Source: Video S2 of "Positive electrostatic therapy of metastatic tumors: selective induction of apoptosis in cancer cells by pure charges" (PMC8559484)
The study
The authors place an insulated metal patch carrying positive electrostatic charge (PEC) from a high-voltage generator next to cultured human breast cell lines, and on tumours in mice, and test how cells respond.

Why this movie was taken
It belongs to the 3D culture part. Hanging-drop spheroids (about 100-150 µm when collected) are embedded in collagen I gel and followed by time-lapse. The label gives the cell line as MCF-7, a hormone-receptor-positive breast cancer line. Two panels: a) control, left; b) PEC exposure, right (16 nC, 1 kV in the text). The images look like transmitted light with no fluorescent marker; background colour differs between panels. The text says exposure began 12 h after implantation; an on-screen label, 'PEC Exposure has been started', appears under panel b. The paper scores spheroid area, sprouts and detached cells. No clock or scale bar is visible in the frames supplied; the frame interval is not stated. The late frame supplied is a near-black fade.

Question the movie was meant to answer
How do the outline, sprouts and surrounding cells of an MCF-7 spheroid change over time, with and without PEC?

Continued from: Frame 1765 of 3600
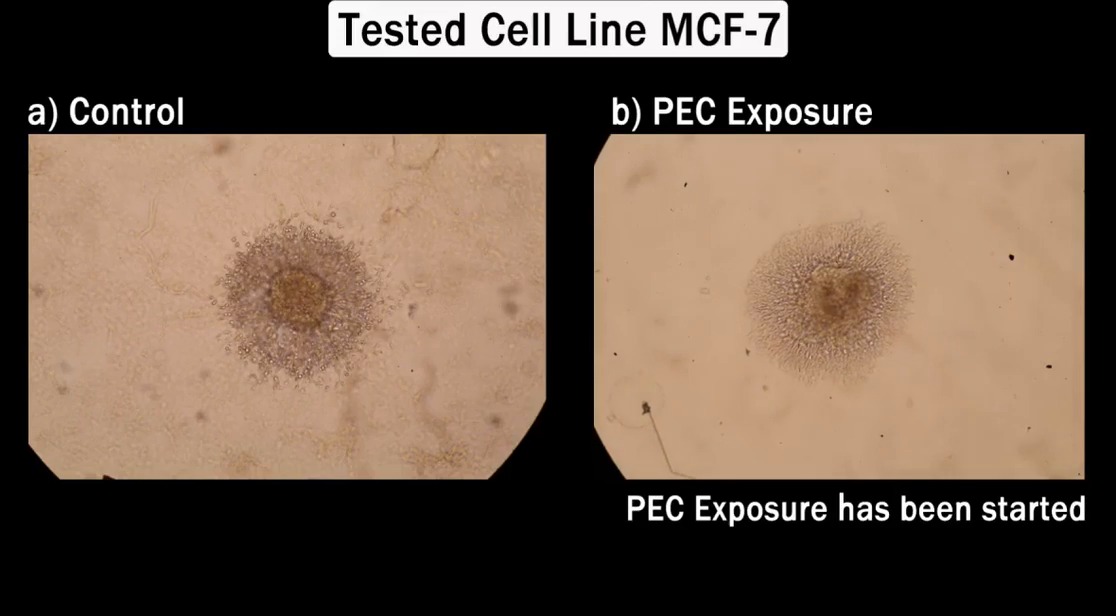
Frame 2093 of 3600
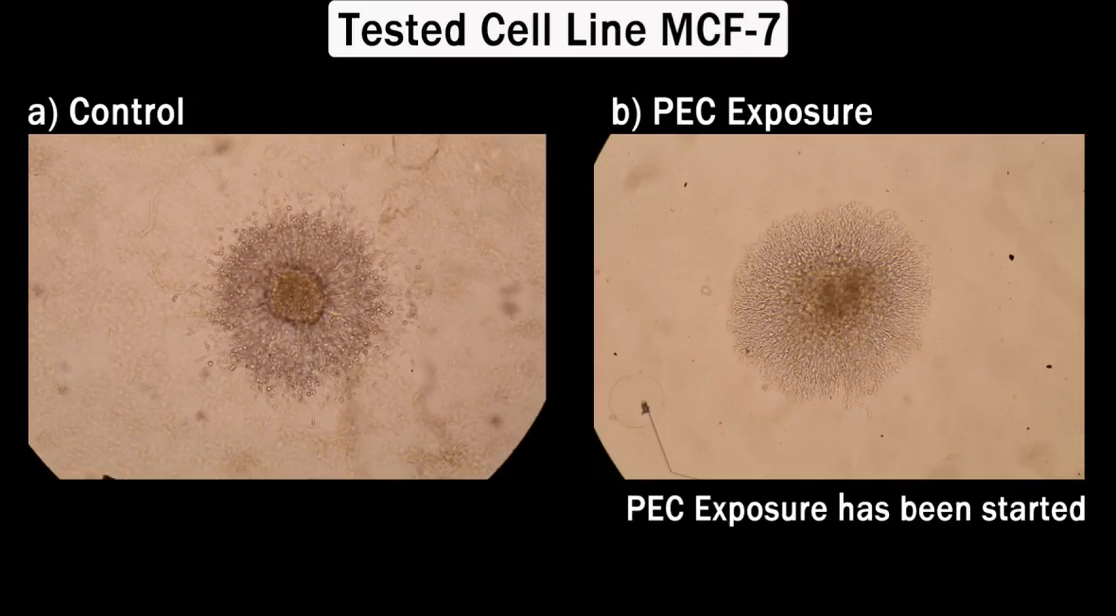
Both MCF-7 spheroids are still spreading, and after about a day of charge exposure the treated one is not restrained: its diameter grows gradually by roughly a fifth to a quarter, against about an eighth in the control. A 48-hour label appears early in this interval. If playback has been even since the 24-hour label, the interval covers roughly nine hours, so the exposed spheroid's area rises by about half. That is faster than MCF-7 division usually allows, so cells are probably also moving outward and the mass is thinning.

The exposed skirt becomes a nearly circular, finely radial sheet, and its core now grades into it without a sharp border. Neighbours probably keep E-cadherin contacts while edge cells pull on collagen. Its edge is toothed, with a few short projections below.

The control keeps a compact core of unchanged size inside more obvious radial rows, and more round cells scatter beyond its right edge. This contrast in dispersal began before exposure, so charge need not explain it.

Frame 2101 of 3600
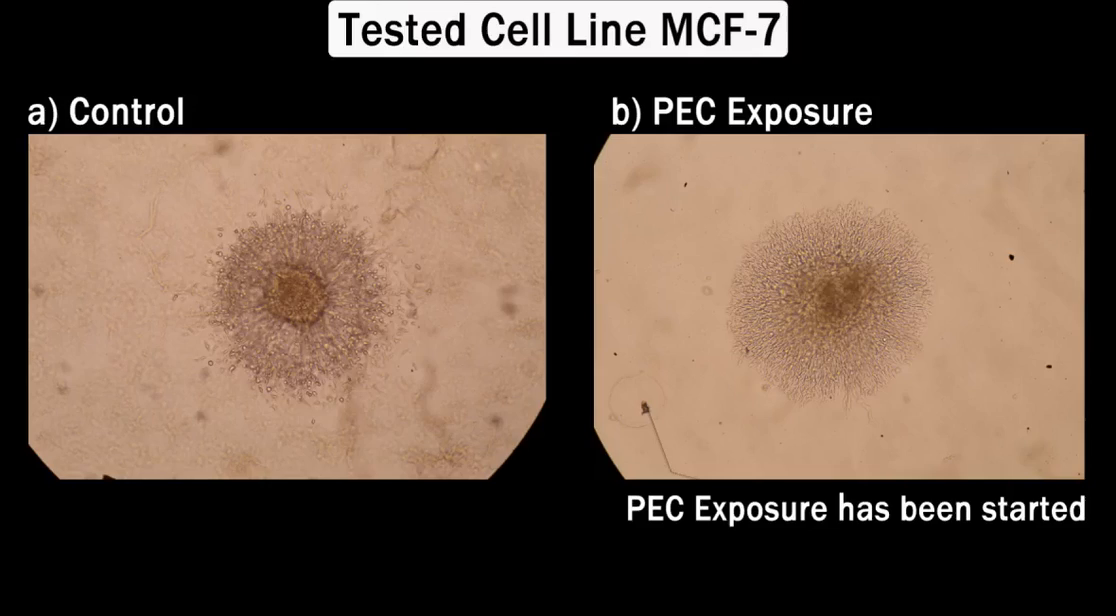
Neither spheroid measurably spreads or retracts in this short interval, so nothing here points to a new response to charge. The control's rim turns crisp in one step and falls back soon after, another periodic refresh of the compressed picture. The slightly softer core edge in the same frame is therefore not core swelling, and the crisper rim is not a sudden loss of adhesion.

The refreshed picture does show the control's outer band as many individual cells with small gaps, as expected if E-cadherin contacts have become partial there. Detached cells lie on several sides, and some are elongated, not round. My earlier description of round cells scattering mainly to the right was therefore too narrow. The elongated ones are probably polarised and pulling on collagen, which favours active migration over passive shedding for at least some of them. A few near the lower left may descend from the isolated cells that divided in the gel, so not every outlying cell need have left the spheroid.

The exposed spheroid keeps its continuous, radially grained skirt and finely toothed edge.

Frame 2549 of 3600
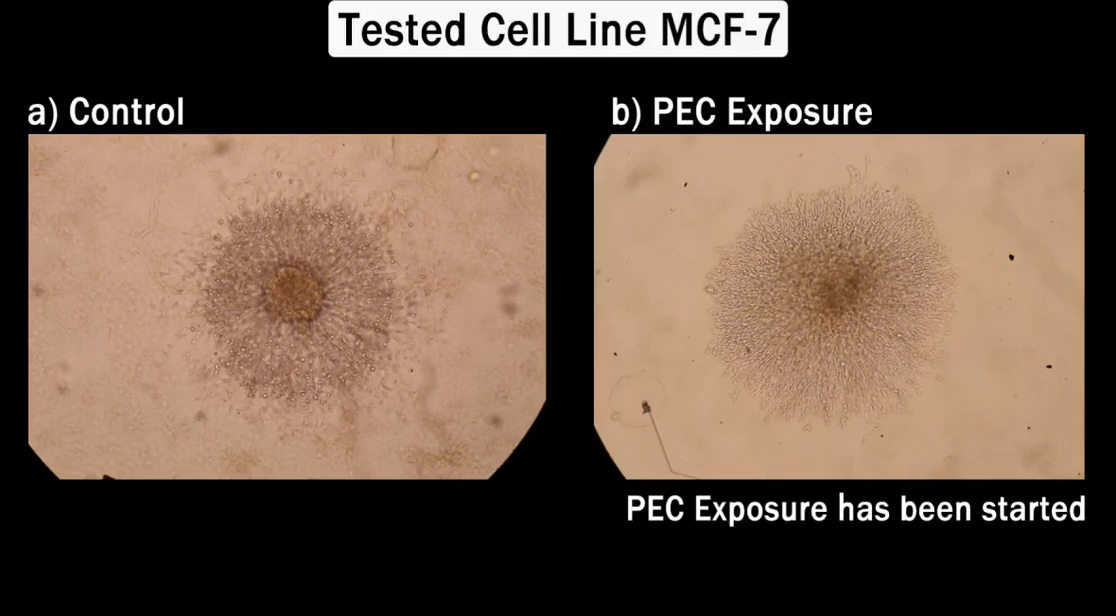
The exposed MCF-7 spheroid keeps spreading as a connected sheet, and parts of its edge now lead the rest. Its diameter grows steadily by nearly a quarter, against roughly 15 per cent in the control, so charge is still not visibly restraining it. If playback is even, this took about twelve hours. Division could then supply part of the added area, with thinning of the rim and outward migration probably supplying the rest.

The outline loses its near-circular shape as short fingers protrude below. At the top, two narrow projections emerge side by side midway through: one is a short stalk with a rounded cell at its tip, the other a thinner process that lengthens until it stands well clear of the sheet. They are the clearest sprout-like structures so far: leading cells are probably pulling on collagen while contacts behind hold. A few cells also sit just outside the lower edge, so shedding is no longer negligible here.

The control's compact core keeps its size within a broadening radial band, and separate cells, many elongated, still surround its rim, suggesting that dispersal continues around a less motile centre.

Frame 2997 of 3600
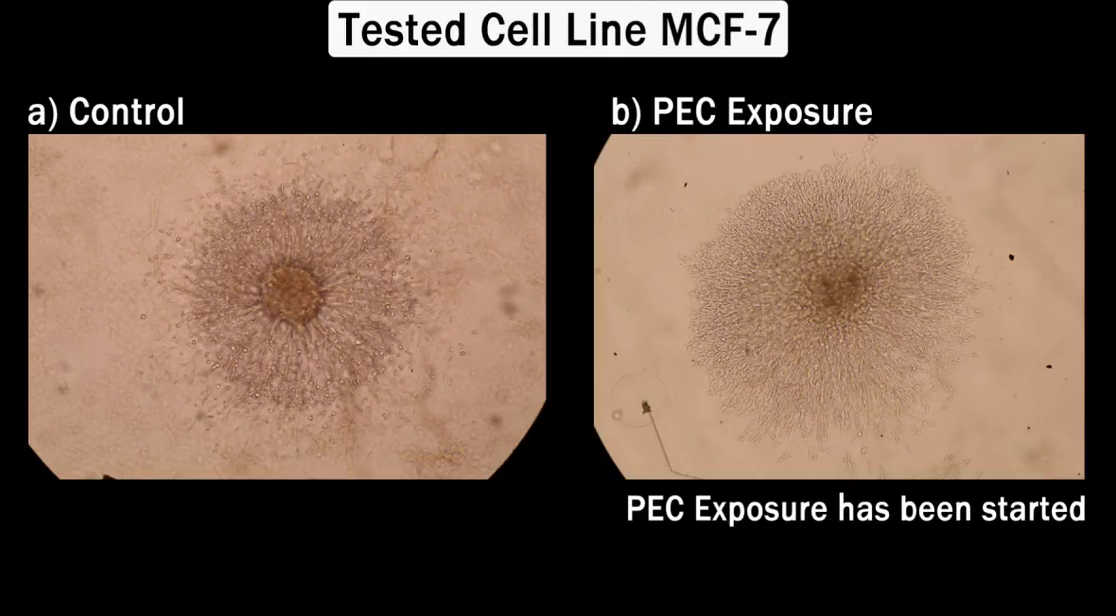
Both MCF-7 spheroids are still extending a thin, radially arranged outgrowth around a dense centre. The exposed sheet widens by about 17 per cent and the control's main cell band by roughly 10 to 13 per cent, so the exposed one keeps its lead. A 72-hour label appears midway, so even playback would make this about twelve hours, long enough for division to contribute alongside migration. Two days of charge exposure have not visibly restrained spreading.

The exposed sheet also releases cells now. The thin projection at the top breaks free as one or two spindle-shaped cells, which move on to the edge of the field, and a new strand later extends from the sheet along the same path, perhaps following matrix the leaders had opened or aligned. Its short neighbour and a single cell beside it are largely caught up by the advancing sheet. Several elongated cells also separate below the lower edge. Elsewhere the front advances as a lobed, toothed sheet, which suggests contacts retained; on its left it engulfs a rounded body that had lain in the gel since before exposure.

The control's core stays compact while the surrounding rows coarsen and gaps open between them, probably because cells pull outward faster than division fills the space. Separate cells now lie farther out on its left too, so dispersal continues.

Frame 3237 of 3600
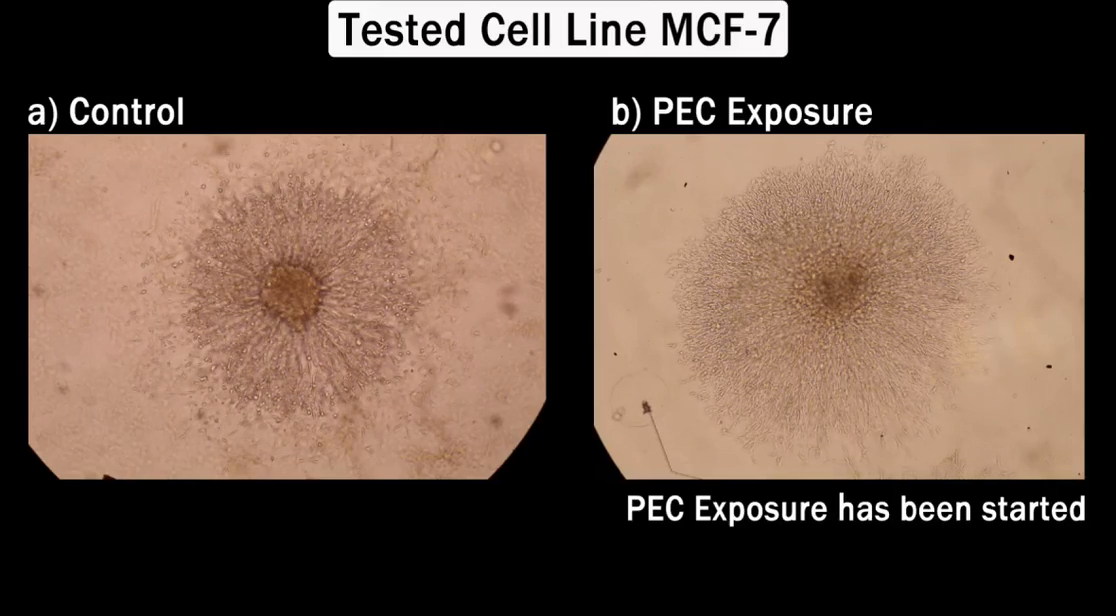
Both MCF-7 spheroids are still spreading, and the exposed one stays ahead: its sheet widens gradually by about 7 per cent, against about 3 to 5 per cent for the control's main band. If playback is even, this is about six hours, so division could supply much of the exposed sheet's new area, with migration and thinning adding to it. After more than two days, charge has still not visibly restrained spreading.

The exposed edge becomes more unevenly lobed, with short tufts and notches, and the narrow strand at the top still runs out to the edge of the field, so its full length cannot be judged. Some groups of rim cells probably pull on the collagen more effectively than their neighbours, while contacts behind keep most of them in the sheet. A separate group of elongated cells gathers along the lower edge of the field. They may have left this sheet or belong to a neighbouring outgrowth, so they cannot all be counted as shed from it. A pale haze blurs the lower right edge late on, so apparent loss of cells there is not reliable.

The control keeps its compact core, gapped radial rows and scattered outlying cells, so its looser dispersal persists.

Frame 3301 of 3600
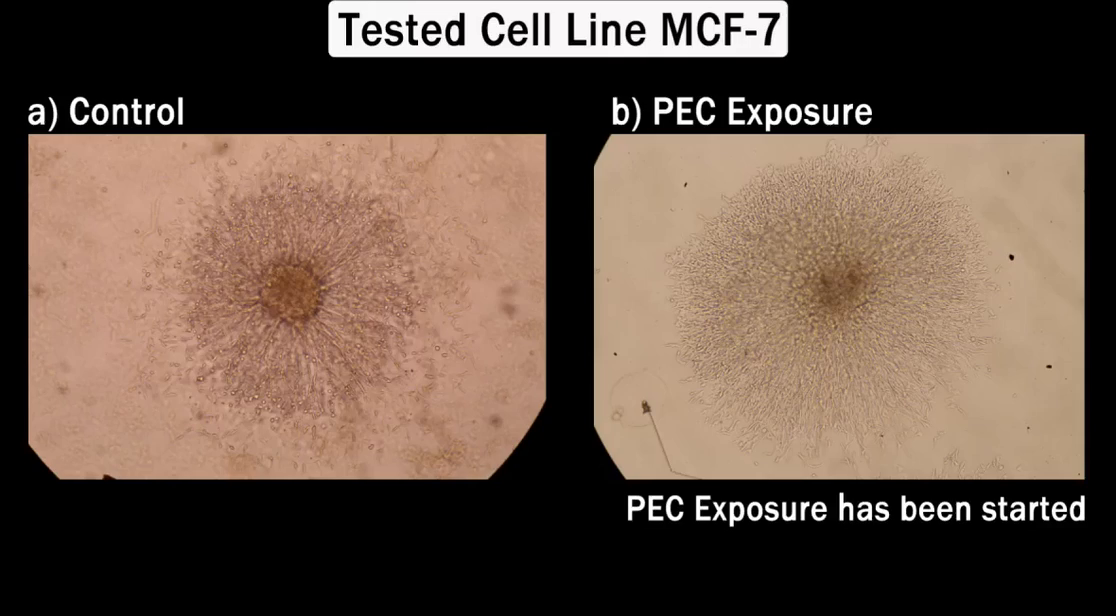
Neither MCF-7 spheroid clearly spreads or retracts here. If playback is even, the interval covers only about two hours, so little new area would be expected from division or collagen-based migration. The exposed sheet gains at most a few per cent in width, and its lobes and short tufts along the top persist. Groups of rim cells therefore probably hold their grip on the matrix without breaking away.

The pale haze over the sheet's lower right clears in one step as the lighting and focus change, revealing a toothed edge of narrow, radially aligned cells with several elongated or rounded cells just outside it. This confirms that the apparent cell loss there was an imaging effect, while modest shedding at that margin is probably real. The separate group of spindle-shaped cells at the field's lower edge is clearer too, but no link to the sheet can be seen.

The control keeps its compact core, gapped radial rows and scattered outlying cells, with no sign of swelling or renewed loosening. Charge still has no visible restraining effect.

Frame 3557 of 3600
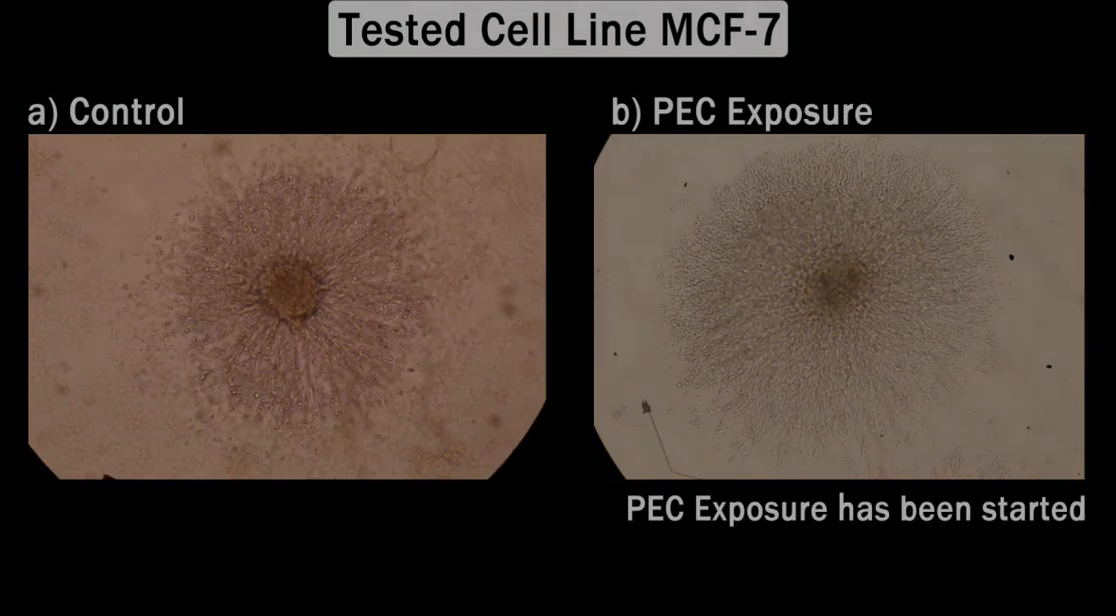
Both MCF-7 spheroids are still creeping outward as the movie ends, now at a similar pace: each widens by only about 3 to 5 per cent, over roughly seven hours if playback is even. Division alone could supply that area, though the persistent radial rows suggest that rim cells are still pulling on collagen. The exposed sheet has slowed. It remains largely continuous and toothed, but its top has met the field edge, where a narrow strand already passes out of view, so further spread or sprouting there would be missed. Elongated cells lie beyond its lower edge, some in the separate group at the border of the field. The control keeps its compact core, gapped rows and outlying cells. The final dimming is a fade, not cell death.

Over the whole exposure the exposed sheet spread more than the control, with no visible restraint by charge. With one unmatched spheroid per condition and divergence before exposure, the movie cannot show that charge promoted spreading, or exclude a modest slowing of what would otherwise have been faster.

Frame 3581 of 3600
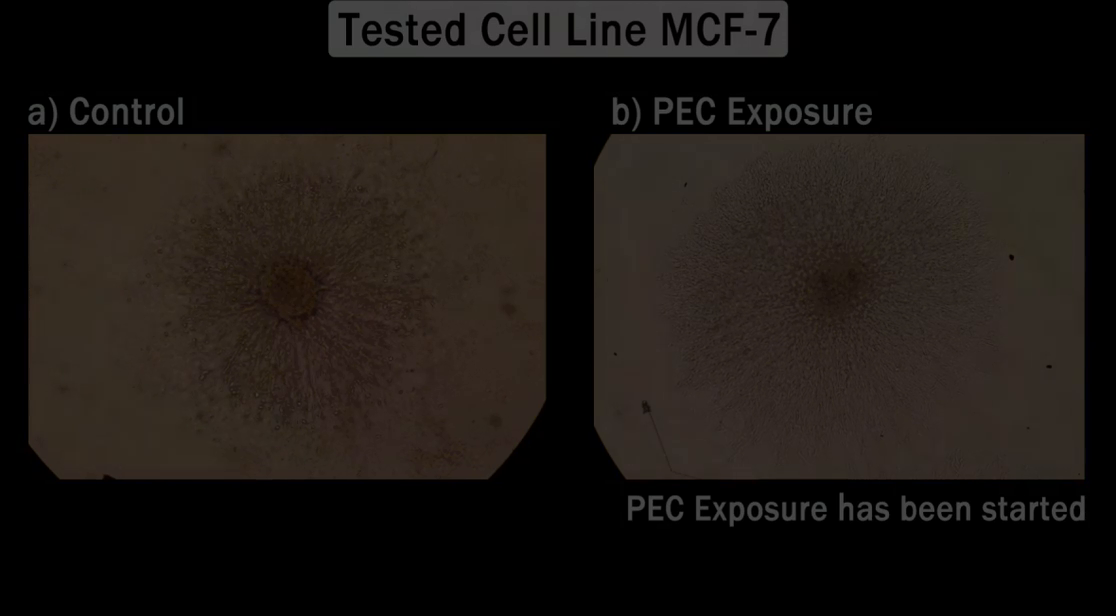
Neither MCF-7 spheroid visibly spreads, retracts or sheds new cells in this last interval. If playback is even, it covers only about 40 minutes, too little for division or traction on collagen to move either margin measurably. The control keeps its compact core, the gapped radial rows and the same rounded outlying cells, and the exposed sheet keeps its reach around a diffuse core. Its pale outer margin drops out of sight first because the picture is fading, so this is not rim retraction or cell loss.

The two end states therefore stand as already described: looser dispersal around a persistent core in the control, and a broader, more continuous sheet under charge. Both probably reflect rim cells pulling outward on the matrix, with more neighbour contacts retained in the exposed sheet. Outline alone cannot show whether charge altered junctions, division or viability.

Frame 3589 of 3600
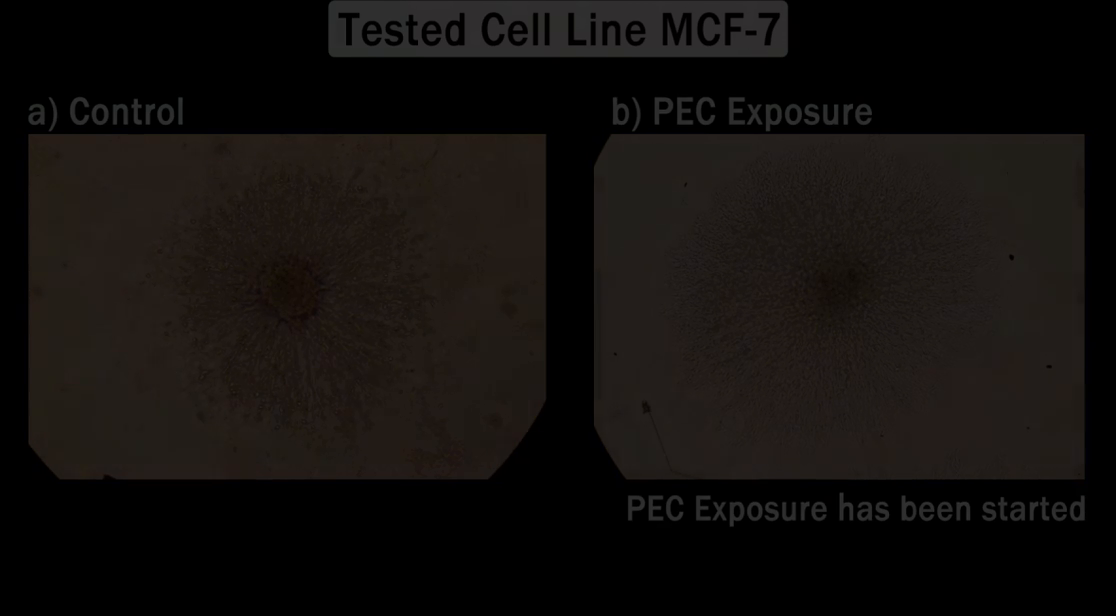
Neither MCF-7 spheroid visibly changes. If playback is even, this interval covers only about 13 minutes, too short for division or collagen-based migration to move either margin. The picture is still fading, but once brightened the exposed sheet reaches as far as before, with its fine radial grain intact. This supports the earlier reading that its pale margin was lost to the fade and not to retraction.

The end states still suggest two ways of spreading. The exposed spheroid is a broad, closely packed sheet around a diffuse core whose border has dissolved but whose centre is no paler than at the start, so the sheet was probably built by division as well as by cells moving outward with many neighbour contacts kept. The control keeps a sharper, compact core inside gapped rows, with separate cells beyond them, as expected from looser contacts at its rim. Charge has not visibly stopped spreading, but one unmatched pair that diverged before exposure cannot show what it changed.

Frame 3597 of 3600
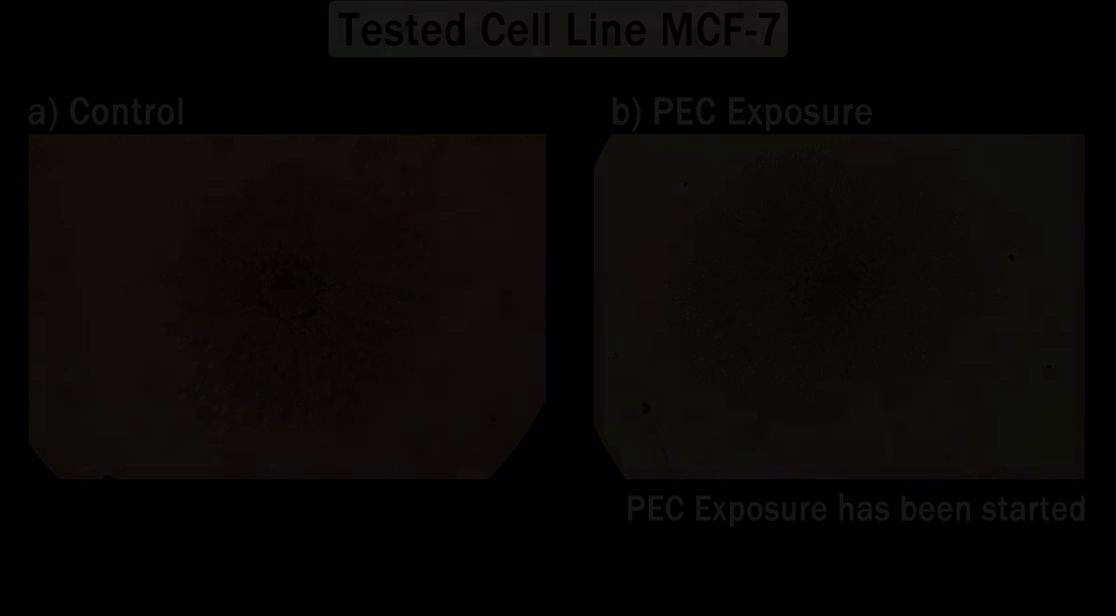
Neither MCF-7 spheroid shows a biological change in these last frames. The interval spans only about 13 minutes if playback is even, and the picture is almost black. Once brightened, the control's compact core and the exposed sheet's broad footprint still lie where they were, so both masses apparently keep their hold on the collagen. The control's outlying cells and the fine rows in both outgrowths break up only because the fade and compression erase faint detail. Their loss says nothing about shedding, junctions or cell death.

The movie therefore ends with both spheroids spread out, the exposed one more widely, and with no visible restraint by charge. Retained E-cadherin contacts in the exposed sheet remain an inference from its close packing. Replicate spheroids matched before exposure, with junction, division and viability markers, would be needed to tell a charge effect from the difference already present at the start.

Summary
Each MCF-7 spheroid is a ball of cells held together mainly by E-cadherin. In collagen its outline depends on that cohesion and on division, rim-cell traction and migration. Times assume even playback between the on-screen 24, 48 and 72 h labels.

Both balls start compact and about equally wide. The control rim loosens by about 14 h (frame 517). The other spheroid follows before its exposure label appears at 24 h. By 47 h (frame 1757) both are radially grained outgrowths of almost equal size, roughly 2.3 times their starting width. The exposed mass then pulls ahead: by about 86 h (frame 3237) the control's main band is a little over three times its starting width and the exposed mass about four. Isolated cells beside the control visibly divide (frames 469–577), so division probably adds to both outgrowths, alongside migration.

The control keeps a compact core inside gapped rows, with scattered cells beyond. The exposed mass becomes a broad, more continuous sheet with a toothed edge and a diffuse core. Neither centre clearly thins away. The exposed sheet slows near the end, and the last dimming is a fade.

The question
The movie partly answers the question. It shows clearly how the outlines change: both spheroids widen throughout, equally until about a day into exposure, after which the exposed one spreads more (compare frames 1757, 2101 and 3237). The control has more separate cells around it, although a few lay in its gel from the start. The exposed sheet forms short lobes and two narrow projections. One is largely caught up by the sheet; the other breaks free as spindle-shaped cells, and a new strand then runs to the field edge (frames 2700–3000). Cells also leave its lower margin, and a group at the field's lower border may be its own or a neighbour's.

The movie does not show what charge did. Each condition has one spheroid, and the two differed before exposure (frames 61–901). Charge produced no visible restraint, but a modest effect either way cannot be excluded. The companion movie of MDA-MB-231 looks different: its exposed spheroid stays far smaller than a strand-forming control. That control was already ahead before the label, so it has the same weakness. Focus shifts limit cell counts.

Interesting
1. The exposed cells form a wide sheet largely in focus together. The mass may be flattening along a gel boundary or the dish floor instead of invading in three dimensions, so area would measure spreading. MCF7 spheroids laid on collagen actively spread, with the extent set by the balance of cortical tensions (PMC11696905). I am moderately unsure, since a single plane hides depth. Confocal stacks with collagen reflection would test it.

2. The control's core stays compact, nearly as wide and as dark as the original ball, while cells around it spread. It could be a cohesive, less motile or nutrient-starved remnant. Its persistence is clear, but the cause is a guess. Staining for E-cadherin, hypoxia, proliferation and death would separate these.

3. Cells in both outgrowths line up in radial rows, with gaps opening late in the control. Other tumour spheroids pull collagen into radial tension that favours invasion (PMC4896628), though crowding from behind could also align cells. I am confident of the rows and unsure of the cause. Fibre imaging, traction mapping and integrin or myosin inhibition, with division blocked separately, would help.

